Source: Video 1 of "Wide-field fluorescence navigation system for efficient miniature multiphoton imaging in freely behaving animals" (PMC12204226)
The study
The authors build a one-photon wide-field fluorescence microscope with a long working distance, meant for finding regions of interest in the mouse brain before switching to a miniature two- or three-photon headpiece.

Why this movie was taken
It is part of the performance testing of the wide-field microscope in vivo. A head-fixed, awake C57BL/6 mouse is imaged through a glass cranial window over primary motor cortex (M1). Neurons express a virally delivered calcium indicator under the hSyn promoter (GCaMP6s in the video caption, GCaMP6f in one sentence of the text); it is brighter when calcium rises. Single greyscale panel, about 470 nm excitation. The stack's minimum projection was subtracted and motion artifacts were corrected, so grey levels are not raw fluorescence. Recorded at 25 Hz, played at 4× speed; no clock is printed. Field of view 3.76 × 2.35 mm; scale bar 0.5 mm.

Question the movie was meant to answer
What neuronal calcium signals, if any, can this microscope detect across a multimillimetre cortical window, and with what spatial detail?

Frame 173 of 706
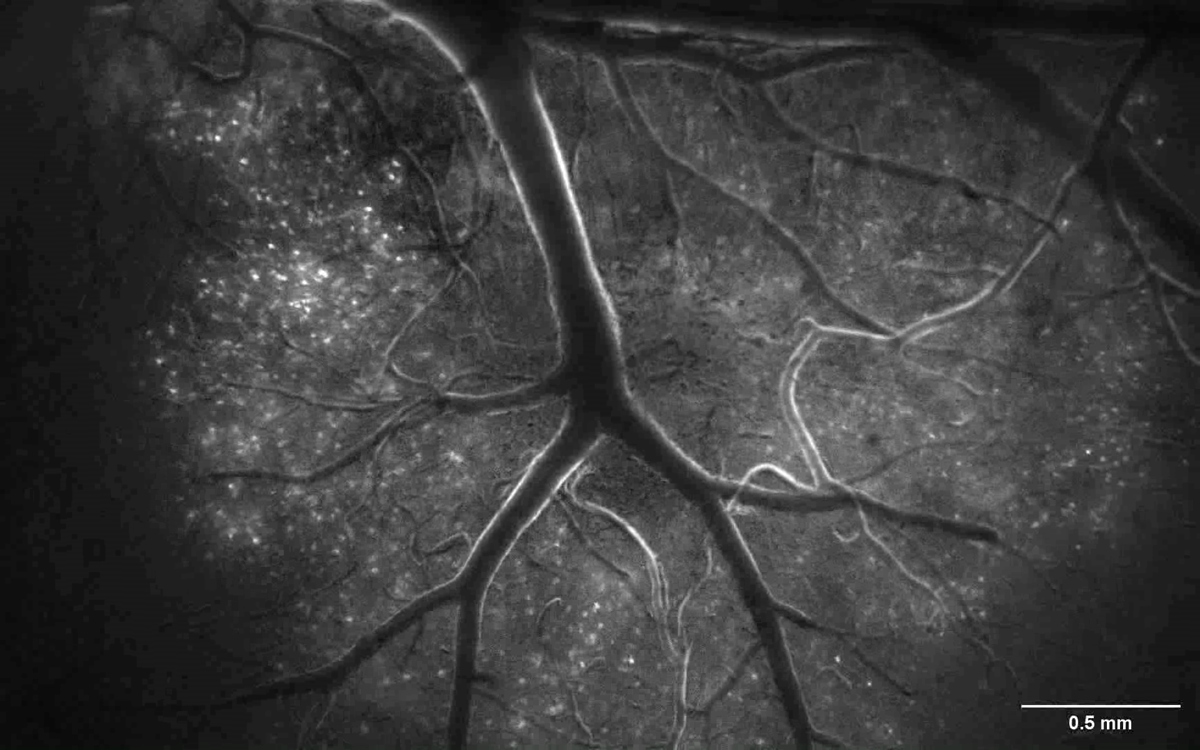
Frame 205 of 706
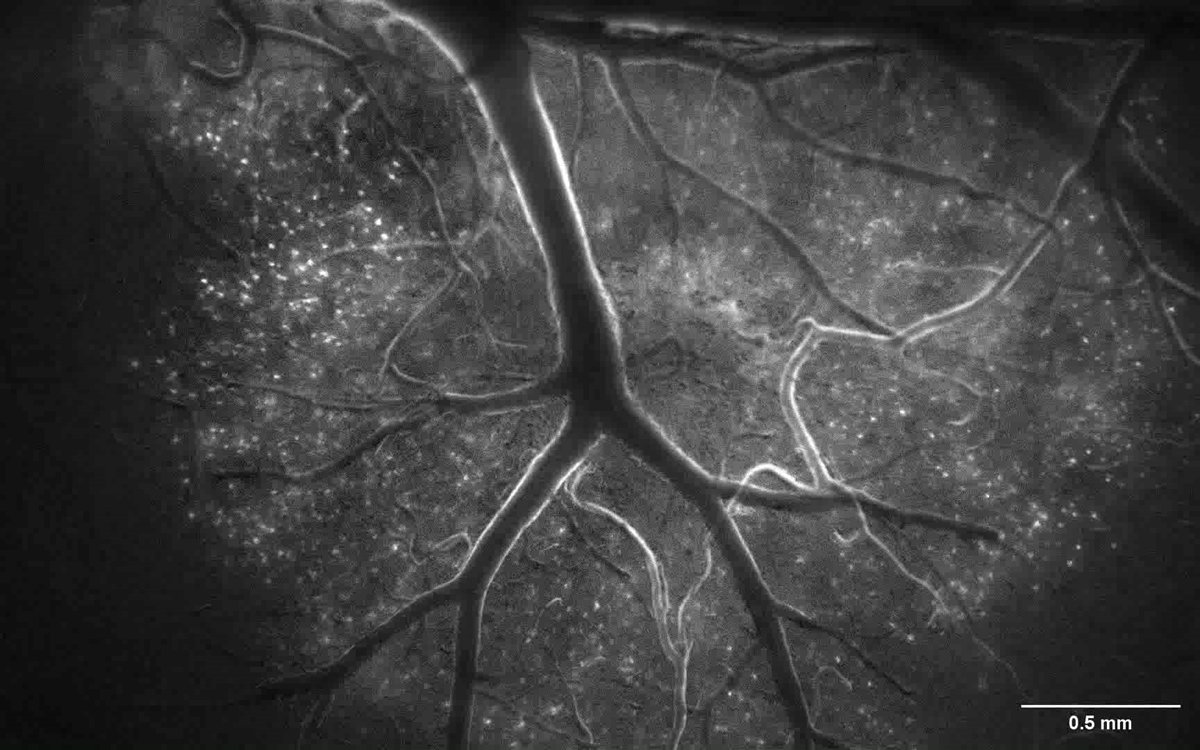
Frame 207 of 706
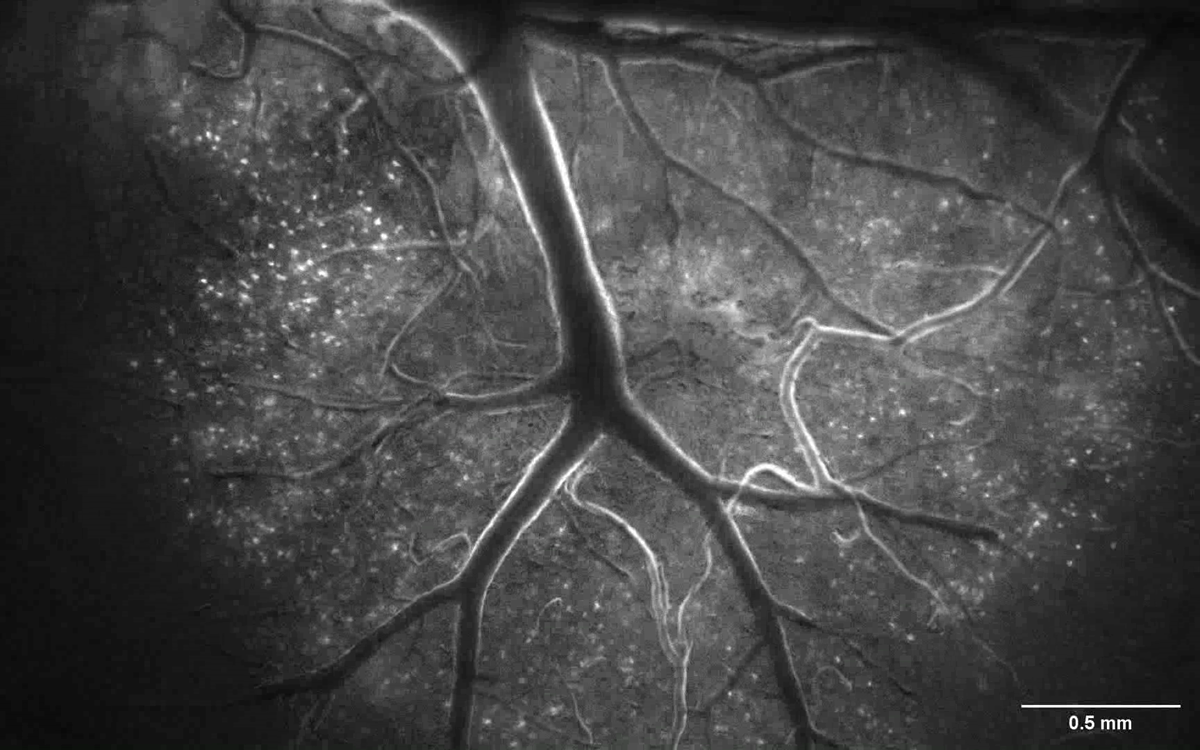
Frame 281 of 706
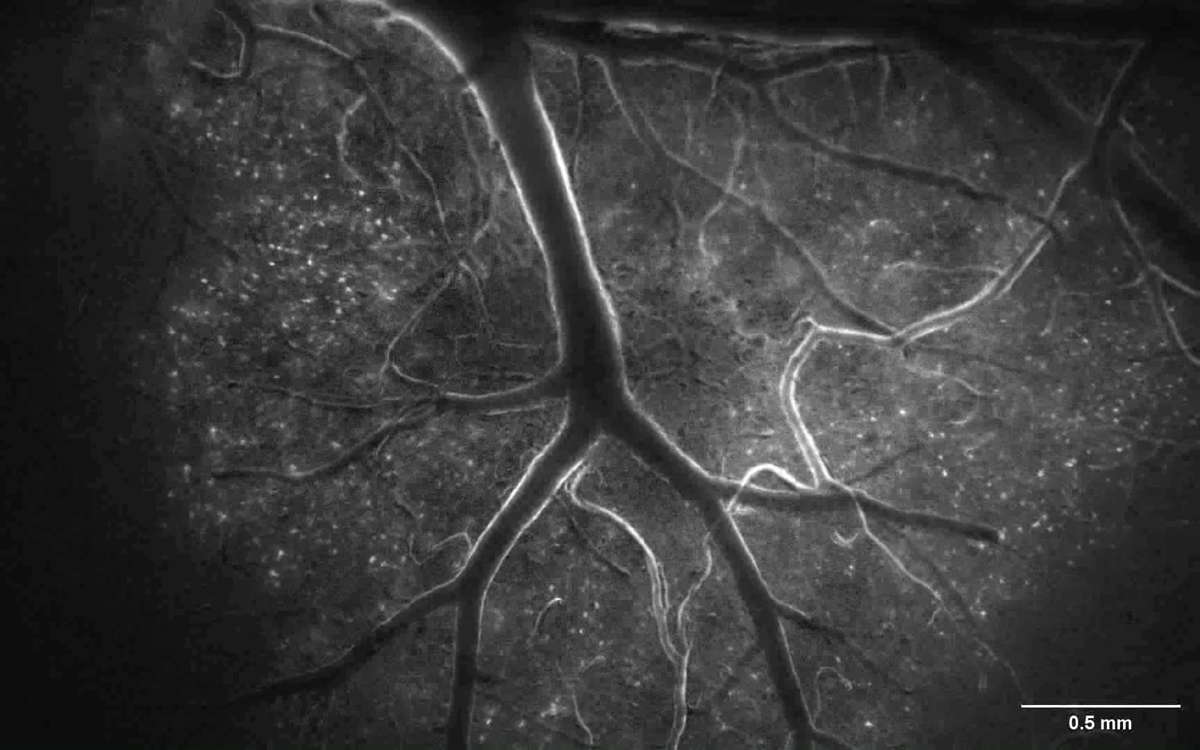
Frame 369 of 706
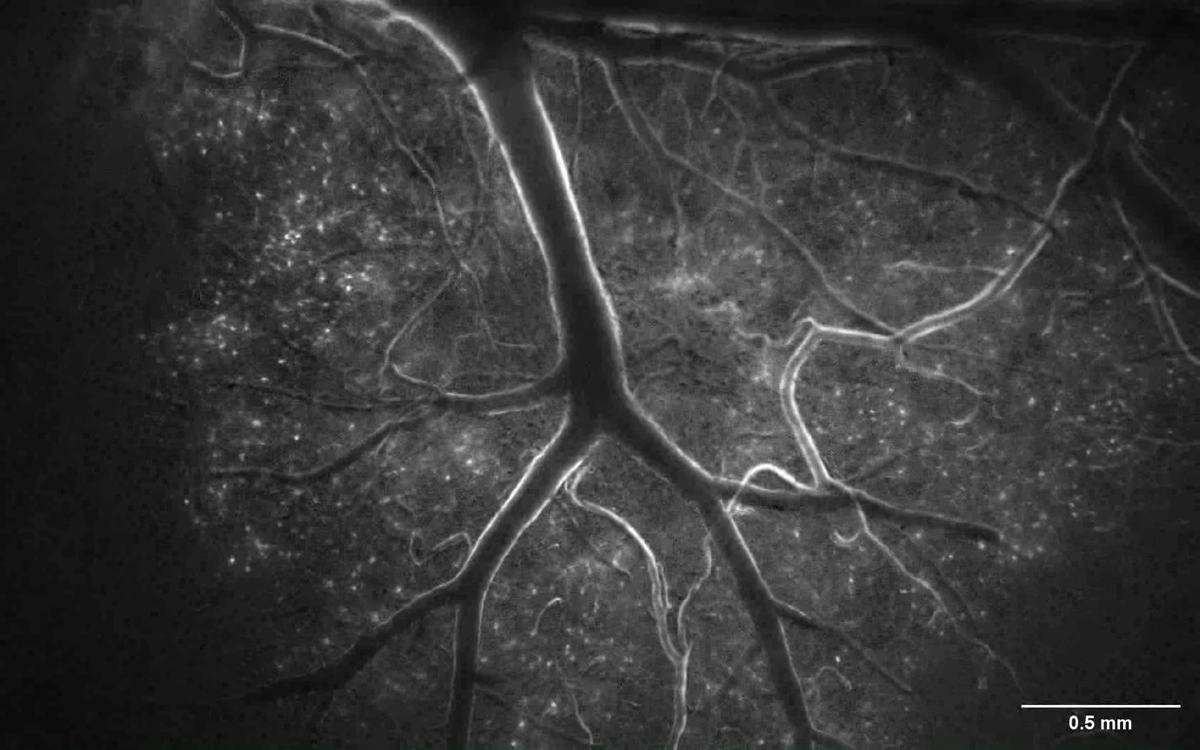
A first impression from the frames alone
A dark trough appears to migrate through the dense-patch side in steps. Because each pixel's minimum was subtracted, very dark tissue is close to its own lowest level. The darkest zone sits in the upper patch beside the trunk at about 121-205, near the fine-vessel junction at about 302-322, in the outer patch at about 383-443, below the side branch and around the junction at about 465-483, and in the wedge beside the vein from about 503 onward. The notes describe rises but not this sequence of lows. It could be a slow travelling suppression of neuropil activity, local increases in blood volume that absorb light, or unrelated local lows that happen to be ordered. Dark fine vessels in the upper zone near 161-182, during the looping vessel's dilation, favour a blood contribution there. A travelling wave is inference.

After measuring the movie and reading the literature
Separate dark spells, not one travelling trough
In this single movie of one mouse's brain surface, three of five reported dark spells are real local dimmings, but the dimming fades and restarts elsewhere, so nothing measured here shows one dark wave moving across the cortex.

The cause cannot be tested here: the movie has no blood-sensitive channel, and no other movie shows this window. One movie of one mouse was measured.

The first reader saw the darkest tissue on the dense-cell side of the big vein move through five places. I measured background between cells against the whole field. Three of the five are real, separate lows: the upper patch near frame 157 (0.60 of expected), the fine-vessel junction near 305 (0.59) and the outer patch near 411 (0.65). When each place is darkest forms contiguous territories, not speckle.

Two of five fail. Tissue below the side branch is darkest at 413, with the outer patch, not after it. The wedge is darkest at 289; from 503 it follows the whole field and only looks dark beside brighter neighbours. The trough also fades between steps: the darkest tenth of the left side goes 0.69, 0.90, 0.74, 0.85, 0.62; the first gap reaches the early-frame range, the second only partly. The 289 dip is shared by all five left regions measured, and the 410 low also by the right control.

A gradient test gave p=0.075 and 0.14, but it missed most waves I planted. A moving-trough filter found 15 and 18 of 20 planted waves of 25 and 35% depth, only 2 of 20 at 15%; in the real data moving was no better than still (p=0.27). Shallow, curved or jumping paths remain untested.

The vessel evidence is mixed. In the first low a vessel just outside the patch darkens more than its surround, as dilation would do. But the vessel inside the patch and the trunk edges show no dilation then, and vessels look widest at 539-573 while tissue brightens. At 410 measured vessel outlines are bright while tissue is dark, so extra blood in them does not explain that low; cell contrast there tends to fall with background. A partly vascular first low and a quiet period at 410 are inferences. Minimum subtraction hides true depths.

The paper's text as read, Fig. 5 and the supplement do not mention the lows; the other movies cannot test them. The nearest paper, PMC12119086, shows patchy blood-related brightness changes with GFP; vessel shadows and slow state-linked fluctuations are also published (PMC11023696, PMC10592480, PMC7758068). What remains is an order of three lows, seen once, without evidence of travel.

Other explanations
1. Blood volume / absorption alone (about 10% for the whole sequence, about 40% as a major part of the first low). For: vessel darkening at 145-190 next to the upper patch, darker fine vessels in the 285-310 difference image. Against: edge index highest (constricted) at ~410; lowest at 539-573 in brightening tissue; vessel inside the upper patch unchanged at 161. Capillary blood volume is not visible and is untested.
2. One slow travelling suppression of neuropil (about 5%). For: ordered, contiguous minima; planar p=0.075; junction dip repeats at 465-483. Against: fades between steps, shared lows, moving filter p=0.27 with a control that works at 25-35% depth, 2 of 5 steps fail.
3. Processing artefact as the sole cause: minimum subtraction, focus or compression (about 10%). For: minimum subtraction makes a shallow low look black; raw baseline is lost; 12-frame refreshes. Against: lows last tens of frames; fine contrast in the upper patch is not reduced in its low (32, 31, 36 at 121, 161, 205; 28 at 243), so no defocus there.

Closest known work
Nearest: PMC12119086 (passages opened): GFP, which does not report calcium, still changes brightness in wide-field and two-photon mouse cortex through blood occlusion, unevenly in space. Same: patchy brightness changes without calcium are expected. Differs: GFP, behaviour-triggered, no sequence of lows.
PMC11023696 (passages opened): spontaneous vasomotion in awake mice; vessels as 'shadows' that lower parenchymal fluorescence on dilation. Differs: mainly stimulus-locked, not GCaMP.
PMC7758068 (passages opened): arteriole diameter in head-fixed mice changes with whisking and sleep, over tens of seconds in REM. Differs: no GCaMP.
PMC10592480 (passages opened): wide-field neuronal and haemodynamic activity in awake mice with a reflectance correction and changing network states. Differs: cortex-wide, corrected.
PMC4737658 (passages opened): propagated infra-slow BOLD in humans, lags about 1 s; different species, scale and speed.
Left as new: only the order of three lows in one recording, which no test here supports as travel. Searches showed no slow travelling suppression in awake cortex in titles and openings; this is a limited search.

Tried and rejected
Planar time-of-minimum test: p=0.075 raw, 0.14 relative; not counted as evidence because its positive control failed (1/12 to 5/12). First version of that script returned no output. Moving-trough filter: negative, control works at 25-35% depth, fails at 15% (2/20). Vessel index against background: broad negative correlation (-0.77 at best) with no clear lag after high-pass filtering; not used for cause. Vessel inside the upper patch and trunk edges did not show dilation in the first low. Spectrum of the global signal: power at the slowest periods, no clean vasomotion peak. Blood-reference correction and repetition: cannot be run.

